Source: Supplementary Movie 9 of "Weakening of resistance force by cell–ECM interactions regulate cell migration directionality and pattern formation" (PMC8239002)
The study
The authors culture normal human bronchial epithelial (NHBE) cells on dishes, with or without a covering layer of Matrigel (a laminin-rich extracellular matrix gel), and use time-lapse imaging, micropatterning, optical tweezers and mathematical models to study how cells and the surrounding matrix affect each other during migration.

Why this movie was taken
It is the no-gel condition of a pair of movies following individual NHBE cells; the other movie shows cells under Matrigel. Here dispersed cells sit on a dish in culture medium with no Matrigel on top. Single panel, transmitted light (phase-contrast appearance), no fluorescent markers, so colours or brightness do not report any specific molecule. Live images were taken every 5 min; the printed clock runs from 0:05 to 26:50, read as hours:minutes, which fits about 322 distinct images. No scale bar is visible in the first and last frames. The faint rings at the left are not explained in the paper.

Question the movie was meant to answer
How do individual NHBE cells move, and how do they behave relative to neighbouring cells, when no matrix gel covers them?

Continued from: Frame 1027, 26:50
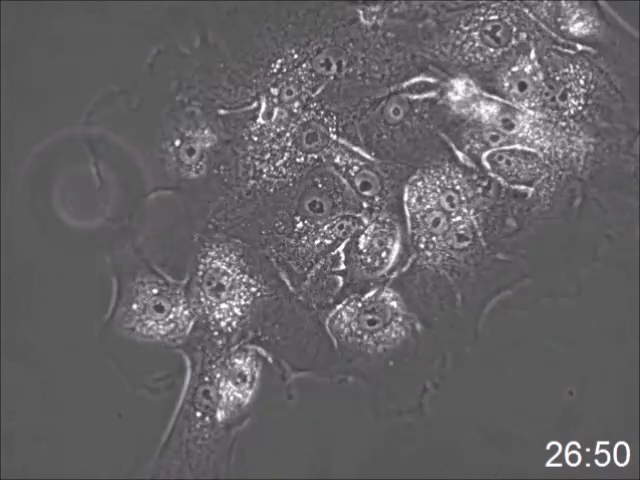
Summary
Each bronchial epithelial cell pulls itself along with lamellipodia gripping the dish, while contacts, probably cadherin junctions, pass force between neighbours. About five dispersed cells (0:05) gather by 1:50 and form a cohesive sheet by 4:35. Border cells crawling outward then tear a hole in it: a slit opens at about 5:55, reseals, reopens at 6:55 and widens by 7:25. The ring opens at about 8:10, but the remaining contacts hold and the cells fold back into a cluster by 11:25. Further groups enter and fuse with it at 13:20 and 19:55. The sheet grows to about twenty nuclei by 26:50 through arrivals, with no division seen.

Ruffles fade where cells meet but persist on free edges, so contact seems to limit protrusion locally without driving cells apart. Free borders alternate between ruffled lamellae and smooth arcs, probably under actomyosin tension. Travel follows whichever protrusions or pulling neighbours dominate: mostly down by 12:55, up and left from about 20:25, then down and right after 25:00.

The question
The movie answers this partly. Without gel, the cells move by broad lamellae, change axis often and keep no lasting direction. Contact usually leads to adhesion: separate cells at 0:05 are a cluster by 11:25, and the merged groups at 20:25 remain one sheet at 26:50. Cohesion is not rigid, because neighbours exchange places, probably overlap, and sometimes separate before rejoining (the small cell by 1:50, the ring at 8:10).

Truly solitary movement is seen only briefly, since most cells join within about three hours, and cells enter and leave this one field. In the paired gel movie many cells are smaller and more elongated, some stay apart and almost in place for most of the recording, and others travel along curved paths that are used repeatedly. The wide lamellae and compact sheet therefore look typical of the gel-free condition, though one field of each cannot measure the gel's effect.

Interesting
1. The bridge cell is rounded from about 22:30. Its nucleus is still visible to 23:15, lost from view until about 25:00, and single with nucleoli when the cell has flattened by 26:50. No furrow forms. This is probably prolonged contraction or crowding (moderately likely), though mitotic delay or slippage is possible. Imaging labelled histone and myosin II would separate these.

2. Paired nuclei occur in more than one cell. The original lower right cell shows two small nuclei side by side from 2:05 to 7:45, and probably again at 10:20 to 10:40. An incoming cell carries another pair from about 21:00, within one outline from 25:00. These cells may be binucleate through failed cytokinesis or fusion (fairly confident, though overlap could mimic it). A membrane label with DNA staining would confirm this, and mixing cells of two labels would test for fusion.

3. The internal hole has smooth, bright upper edges by 8:00 and a thin ruffled lamella entering from below, yet it opens outward instead of closing. Other epithelia close gaps by crawling at convex edges and purse-string-like movement at concave ones (PMC12527913). Here outward traction may have exceeded both (the opening is clear, the cause a guess). Traction force microscopy with live actin and E-cadherin markers could test this, as could cutting the hole's edge with a laser to measure recoil. Inhibiting Arp2/3 would weaken the outward lamellae but also the crawling into the hole, so its net effect would show which matters more.

